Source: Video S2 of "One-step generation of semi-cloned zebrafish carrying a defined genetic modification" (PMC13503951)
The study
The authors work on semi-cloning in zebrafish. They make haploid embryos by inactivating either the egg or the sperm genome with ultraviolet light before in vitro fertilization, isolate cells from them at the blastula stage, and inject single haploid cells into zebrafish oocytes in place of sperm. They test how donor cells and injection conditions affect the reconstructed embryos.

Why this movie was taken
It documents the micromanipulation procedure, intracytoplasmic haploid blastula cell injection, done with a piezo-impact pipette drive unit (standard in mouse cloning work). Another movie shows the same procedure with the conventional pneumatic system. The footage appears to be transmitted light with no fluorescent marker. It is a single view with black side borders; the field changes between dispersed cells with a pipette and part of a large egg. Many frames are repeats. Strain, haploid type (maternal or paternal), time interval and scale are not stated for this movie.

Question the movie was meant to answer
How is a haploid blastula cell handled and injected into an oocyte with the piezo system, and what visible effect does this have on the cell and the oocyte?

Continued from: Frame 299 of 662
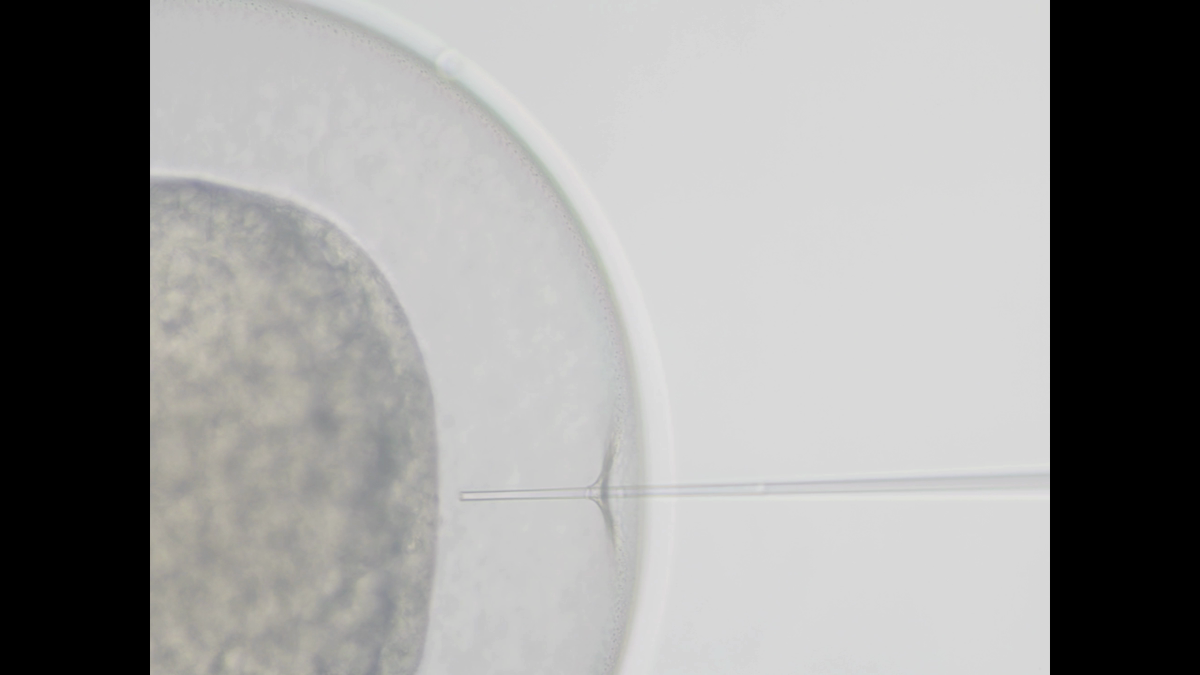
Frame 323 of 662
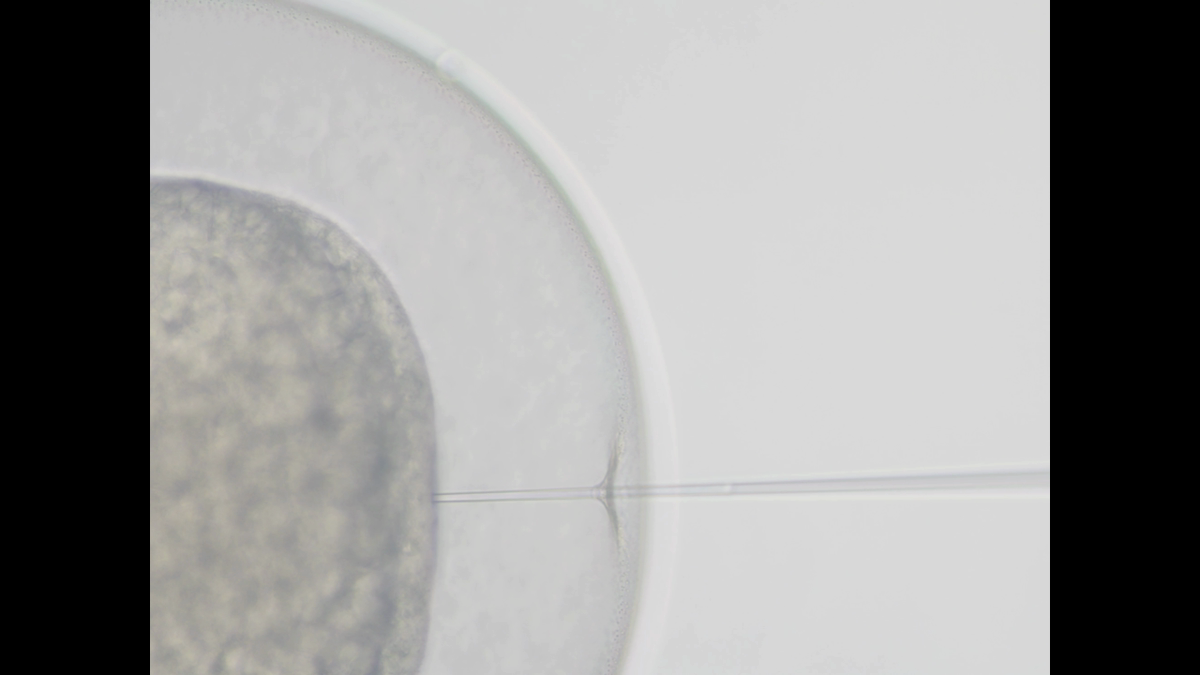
The pipette has reached the egg, but the egg's membrane shows no sign of resisting it or giving way. The tip crossed the remaining perivitelline gap during the first half of the interval, then stayed at the egg's edge. The egg hardly shifted and shows no inward dent or leak, so contact is probably light, with the membrane and its actin-rich cortex still unbroken. The tip could also lie slightly above or below the edge and only appear to touch it in this view.

The chorion did not follow this advance: its collar stayed put or relaxed slightly outward while the glass slid through. This supports full penetration and shows that any grip at the opening is weak enough to allow sliding, leaving the egg as the next barrier.

The faint lumen mark advanced with the pipette. After the tip stopped it may have crept slightly toward the mouth, but the change is too small to call delivery, and the mark's identity remains uncertain.

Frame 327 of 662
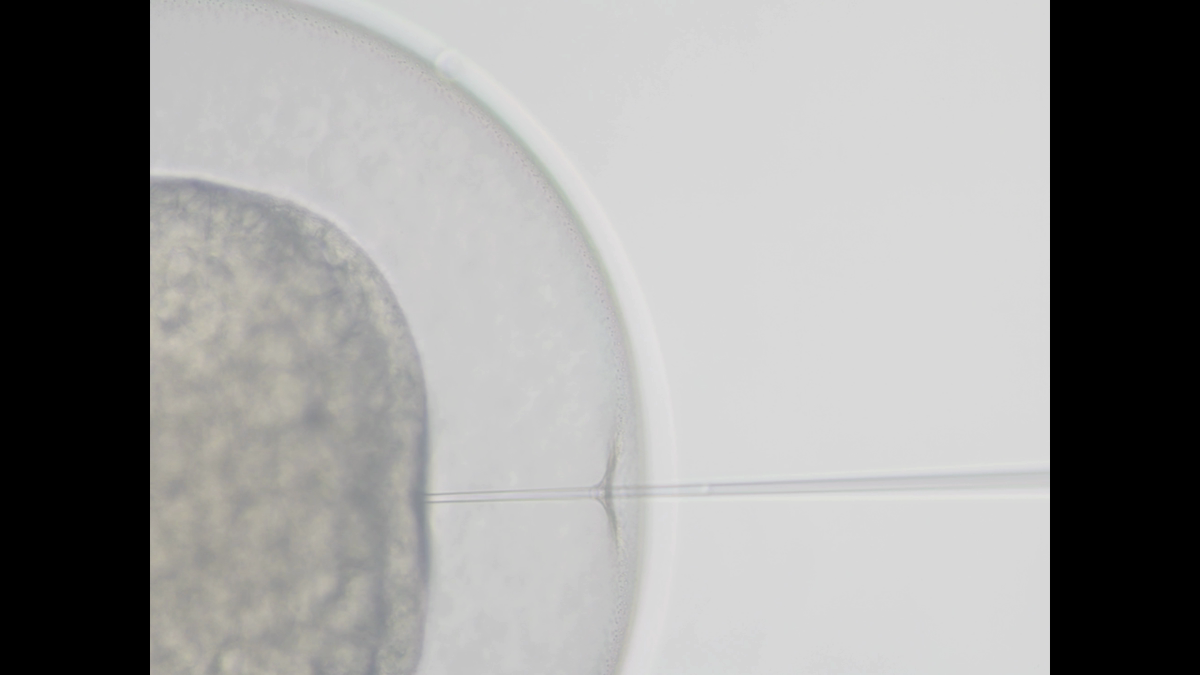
The egg surface is now carrying the pipette's load: it yields inward in a broad, shallow dent centred on the tip. The glass advanced only slightly, and the egg's edge moved in with it while the egg's upper contour barely shifted, so this is local deformation rather than the whole egg being pushed away. That makes last interval's apparent contact real, rather than an overlap in the view. A dent much wider than the tip suggests that membrane and cortex under tension are spreading the force sideways. The edge has darkened there, probably because the bent surface refracts light differently. With no leak and no recoil, the membrane is probably still unbroken.

The chorion's collar did not follow, so the glass is sliding freely through it.

The faint lumen mark moved toward the mouth by clearly more than the pipette advanced, so the contents are now being pushed forward. This strengthens the hint of creep noted earlier, but nothing has visibly emerged, and the mark may be a fluid boundary rather than the donor. No piezo pulse can be identified.

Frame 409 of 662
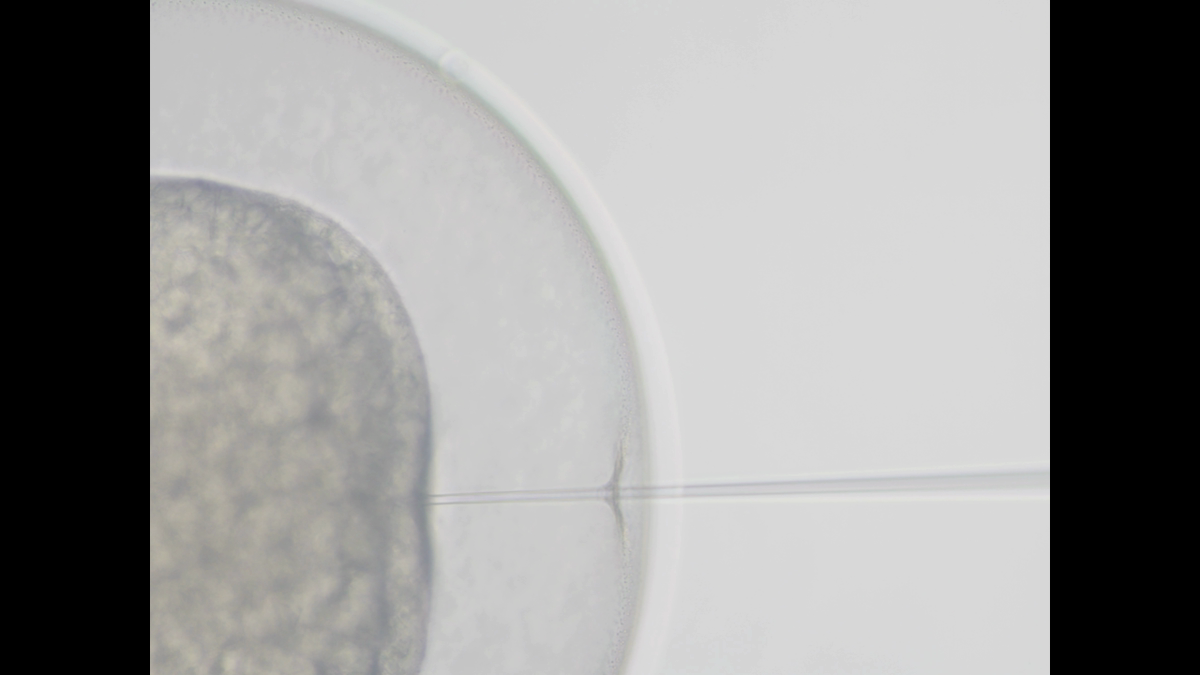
The egg surface first takes more load and then partly lets go, which suggests that its membrane was pierced during this interval. The dent deepens slowly to about twice its starting depth, then recovers part of the way and settles. As it recovers, faint lines continuing the pipette walls appear in the peripheral cytoplasm. Membrane slipping back along glass that has entered would look like this; a slight easing of the pipette, or glass lying above or below the egg, could too. The relaxation is gradual, with no abrupt snap, so a piezo pulse cannot be identified. Egg, chorion and tip also drift slightly together toward the pipette's base. No yolk or cytoplasm leaks.

The lumen mark moves toward the mouth while the dent deepens, then stops just outside the chorion and stays there. The operator has therefore paused the contents, with the probable donor still a long way from the mouth. Placing the tip before expelling anything would limit how much medium enters the egg with the cell. Nothing has been delivered yet.

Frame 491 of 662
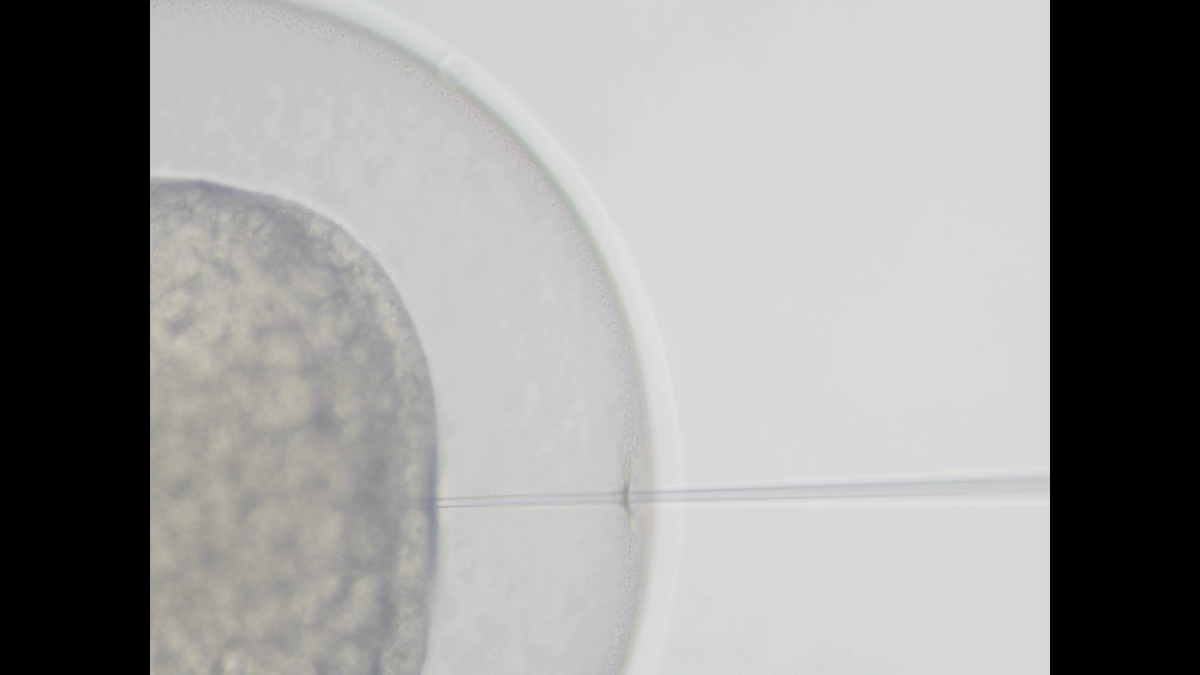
The donor is now being delivered: the pipette's contents run to the mouth and leave it, and the glass then starts to back out. The lumen mark, paused until now, crosses the chorion and travels the length of the pipette inside the perivitelline space. Just ahead of it runs a pale, elongated stretch about two cell diameters long, which matches the plug seen after aspiration and supports reading it as the donor. It reaches the egg's edge and disappears. Nothing spills into the perivitelline fluid and the surface does not balloon, so the contents most likely entered the egg. Whether the nucleus arrived, intact or not, cannot be seen.

The dent stays almost unchanged throughout the expulsion, so the egg holds the glass steadily. Only after the mark is gone does the edge move back outward, with the chorion's collar slipping outward at the same time. Both follow the glass, so pull-back explains them better than a new puncture or a piezo jolt. Faint lines of the pipette walls still reach into the peripheral cytoplasm, which supports an entry made before the contents moved. No yolk leaks.

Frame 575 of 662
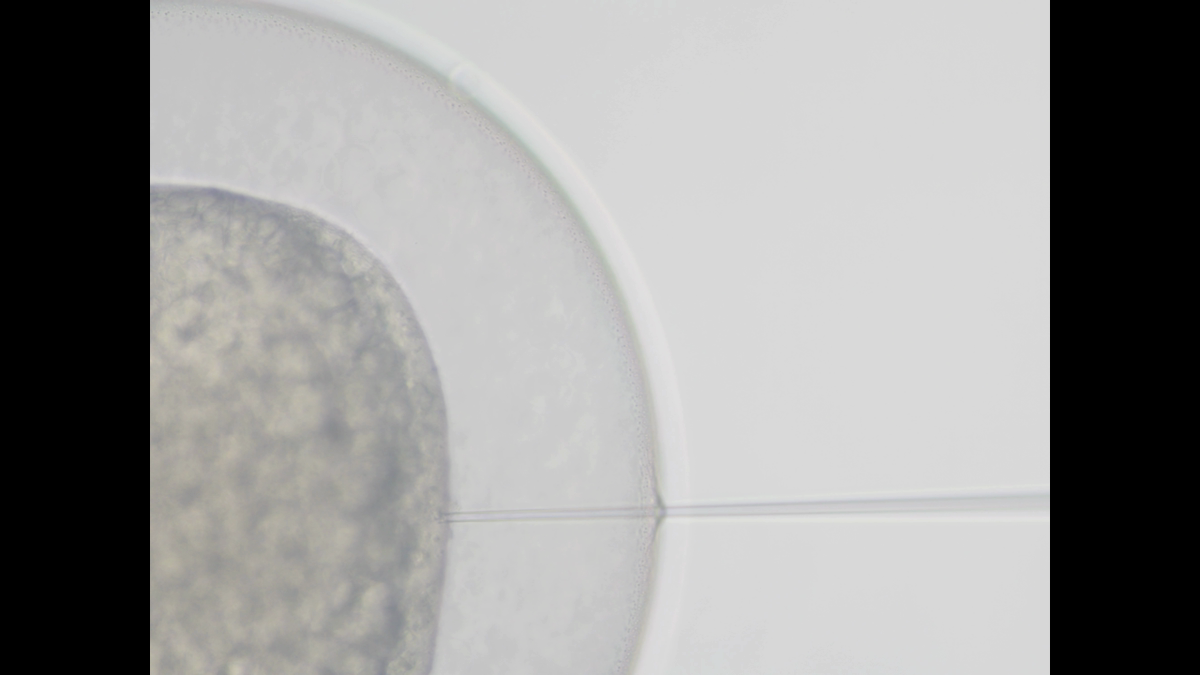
The pipette is being drawn back through the egg surface, which closes around it without spilling yolk. The faint walls reaching into the peripheral cytoplasm sharpen and shorten, until the squared tip lies just inside the egg's edge. This supports a pipette that had entered, though overlap remains possible. The chorion's collar has flipped from pointing inward to pointing outward, moving well beyond the slight shift shared by egg and envelope: the glass is dragging the chorion backward by friction. Most of this happened early, then the assembly only drifted.

Late in the interval a small grainy patch appears on the egg surface on one side of the glass. It is new, and could be a little exuded cytoplasm, puckered membrane or donor material that did not stay inside. The smooth bump on the other side is not damage: it matches the bump already on the egg before the pipette arrived, now visible again as the dark, bent edge fades. In other eggs, calcium entry drives vesicle fusion and actomyosin closure of such wounds, probably here too. The donor cannot be distinguished inside the egg.

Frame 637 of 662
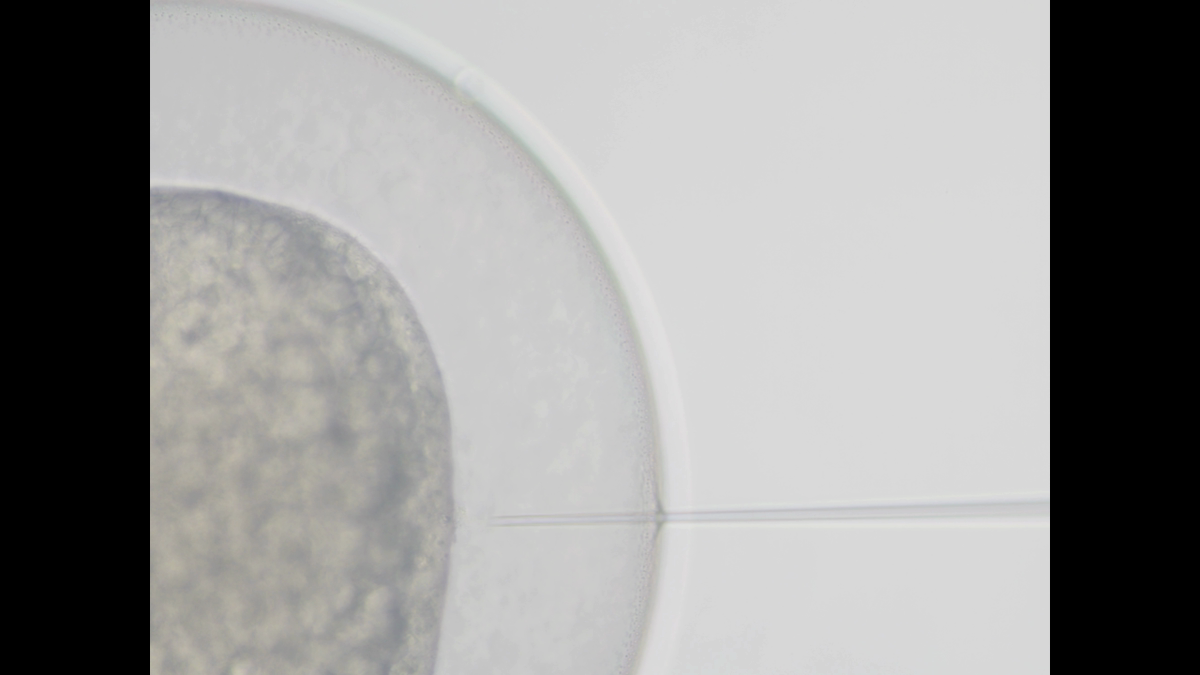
The egg surface is holding closed as the pipette leaves it, so any puncture has probably sealed or is small enough to retain the yolk. The tip lingered at the egg's edge for about half the interval, slid just clear, paused there, then retreated through the perivitelline fluid. No yolk followed, and the edge was not drawn out with the glass, so the membrane did not cling strongly. An egg that was only dented would also look intact, so sealing is inferred.

The grainy patch beside the entry point stayed on the egg when the glass left, and it spreads slightly into the fluid in front of the egg. It is therefore not debris stuck to the pipette, and fits a trace of exuded cytoplasm or donor material. A small dark spot now marks the egg's edge where the tip had been, probably the closing wound. No intact donor cell appears in the fluid, which fits delivery, although part of it could have escaped in the grainy material.

The chorion's outward collar has barely changed while the glass slides through, so its grip allows sliding. No cytoplasmic cap is apparent yet.

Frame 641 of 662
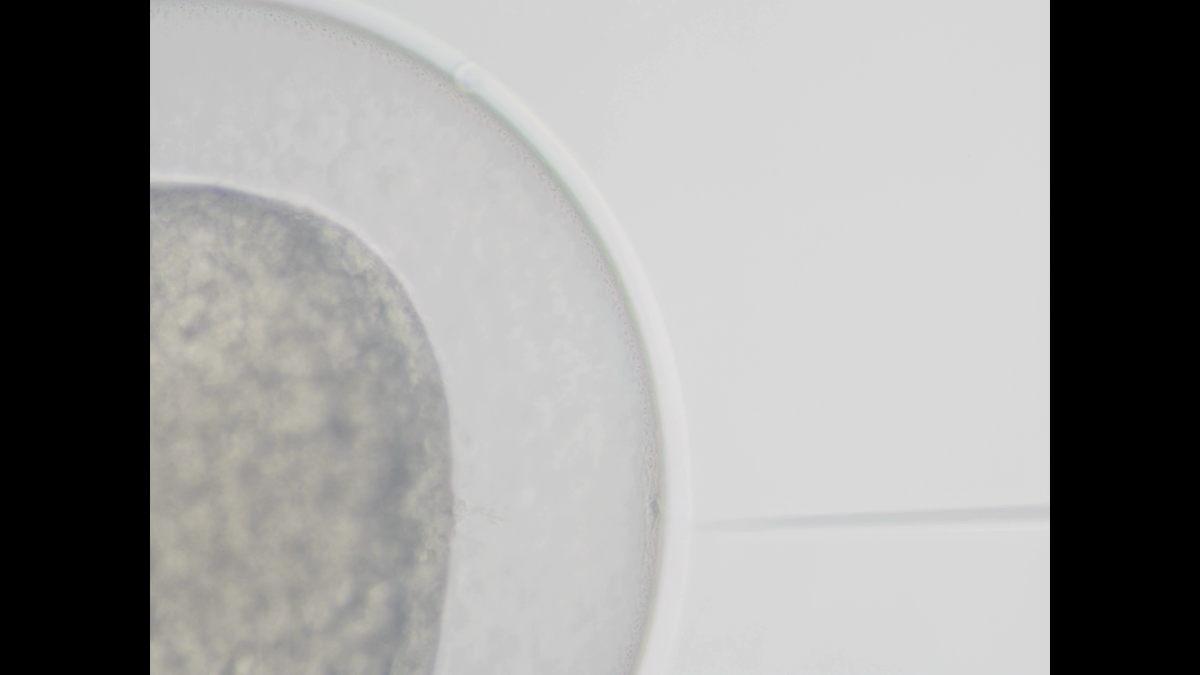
The egg is now free of the pipette and keeps its shape, but the injection site has probably lost a trace of material. A small, pale, rounded protrusion now shows on the egg's surface where the grainy patch had gathered, with a wispy strand trailing into the perivitelline fluid toward the pipette's exit path. This could be extruded cytoplasm, a membrane tether or donor material. It is smaller than a donor cell, so it is not the whole donor left outside. A focus shift accompanied the withdrawal, so the rounded outline may have been there already. The bump seen before injection lies on the other side of the entry point, so this is probably a separate structure. No yolk streams out and the contour does not sag, so any wound is sealed or very small.

The chorion has returned to its smooth curve, as expected of an elastic envelope once the glass stops dragging on it. A small dark mark remains at the crossing point, probably the puncture or micropyle, but whether it is open cannot be told.

With the lumen contents already expelled, delivery is likely, but nothing yet shows that the donor nucleus is being remodelled.

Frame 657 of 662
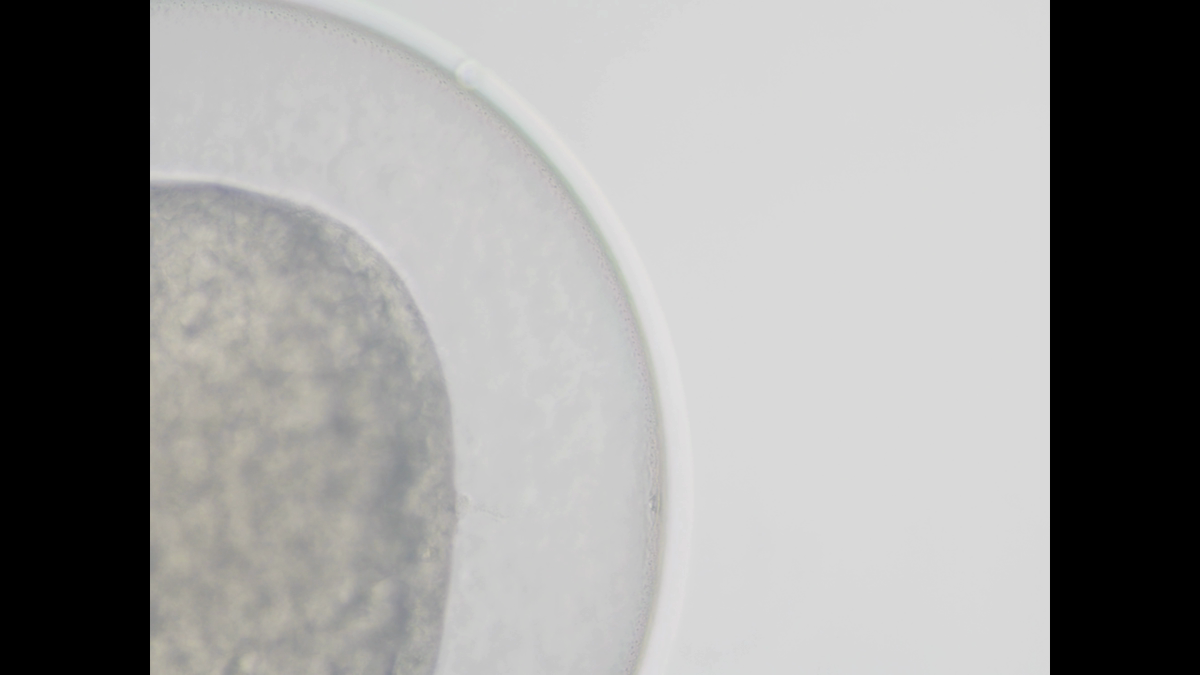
The egg stays stable now that the pipette has gone, so any wound is holding, at least over this brief interval. The yolk-rich interior keeps the same pattern and the surface keeps its curve, with no sagging and no stream of yolk. The small rounded protrusion and its wispy strand remain attached at the injection site without clearly growing or drifting off. That argues against continuing leakage and against loose debris, and fits a small plug of extruded cytoplasm or a membrane tether, although stuck donor fragments would look much the same. The strand is slightly easier to see, probably only through focus.

The chorion keeps its smooth curve, and the mark at the crossing point persists, so the envelope shows lasting local damage or a micropyle there, but no spreading tear.

Egg and envelope survived the handling in outward form. Whether the donor nucleus is inside, and whether egg cytoplasm has begun to remodel it, cannot be seen; no blastodisc or cleavage has appeared.

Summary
Semi-cloning replaces the sperm's genome with the nucleus of a haploid blastomere, which must pass the chorion and egg membrane to reach egg cytoplasm. Dissociated donors are shown at frames 1–151. One round cell, wider than the pipette, is drawn in as a tongue (101–115), abruptly loses its round shape (117) and has left the mouth by 123, then travels up the lumen as a grainy plug with trailing specks (129–151). After a cut (153), the recipient egg lies inside a widely raised chorion, so it has probably been activated. The pipette is aimed at a chorion speck already present at 191. The chorion stretches into a deep cone (283–295), then recoils as the glass passes through (299). The egg surface dents from 327, deepens to about 357 and partly relaxes by 391, when lines continuing the glass appear inside it; puncture is probable there. Between about 415 and 467 the lumen contents run to the mouth and disappear at the egg, without spilling. The glass then backs out, the dent vanishes (479–499), and the pipette is clear of the chorion by 641. A grainy patch appears at the entry from about 557 and shows as a small protrusion with a strand at 641–657. No blastodisc or cleavage appears. Repeated frames prevent real timing.

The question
The movie answers most of the handling question. It shows donor aspiration with visible deformation (101–151), chorion crossing (283–299), loading and probable puncture of the egg surface (327–391), expulsion of the donor plug (415–467) and withdrawal (479–641). The cell is squeezed into a plug more than two cell diameters long and probably damaged, as its collapse and shed specks suggest; whether its nucleus stayed intact is not visible. The egg shows a temporary dent and a small surface exudate, without yolk leakage or collapse. Delivery is likely, because the plug leaves the mouth while the tip sits at or in the egg and no cell is left in the fluid, but the donor is never seen inside. Individual piezo pulses cannot be identified. In the one pneumatic example (Video S1), the chorion is dragged against the egg, the egg is flattened far more deeply, and its surface is drawn out around the retreating pipette. The piezo example deforms the egg less, but one egg each, with different pipettes and operators' movements, cannot establish an advantage. Later development is not shown.

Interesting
First, the chorion was already raised before injection, here and in Video S1, so the donor probably entered an activated egg. Activation timing could affect whether donor chromatin matches the egg's cell cycle. I am fairly confident of activation, not of the consequence. Calcium imaging, and injection at set times after water contact with chromatin staining, would test it.

Second, the pipette was aimed at a pre-existing speck that may be the micropyle, yet the chorion stretched strongly before release. The zebrafish micropyle narrows to about 3 µm (PMC11684642), so the tip may have jammed in it or punctured solid envelope; my confidence in a micropyle is low to moderate. Electron microscopy of the site, or force measurements there and elsewhere, would distinguish these.

Third, the grainy patch and protrusion appeared only after the contents were expelled, so part of the donor, or egg cytoplasm, may have come back out. The bump seen before injection lies on the other side of the entry point, so a polar body is a less likely explanation for the protrusion. Confidence in any identity is low. Labelling donor membrane and DNA separately, with mock injections as controls, would test whether donor material stays outside.

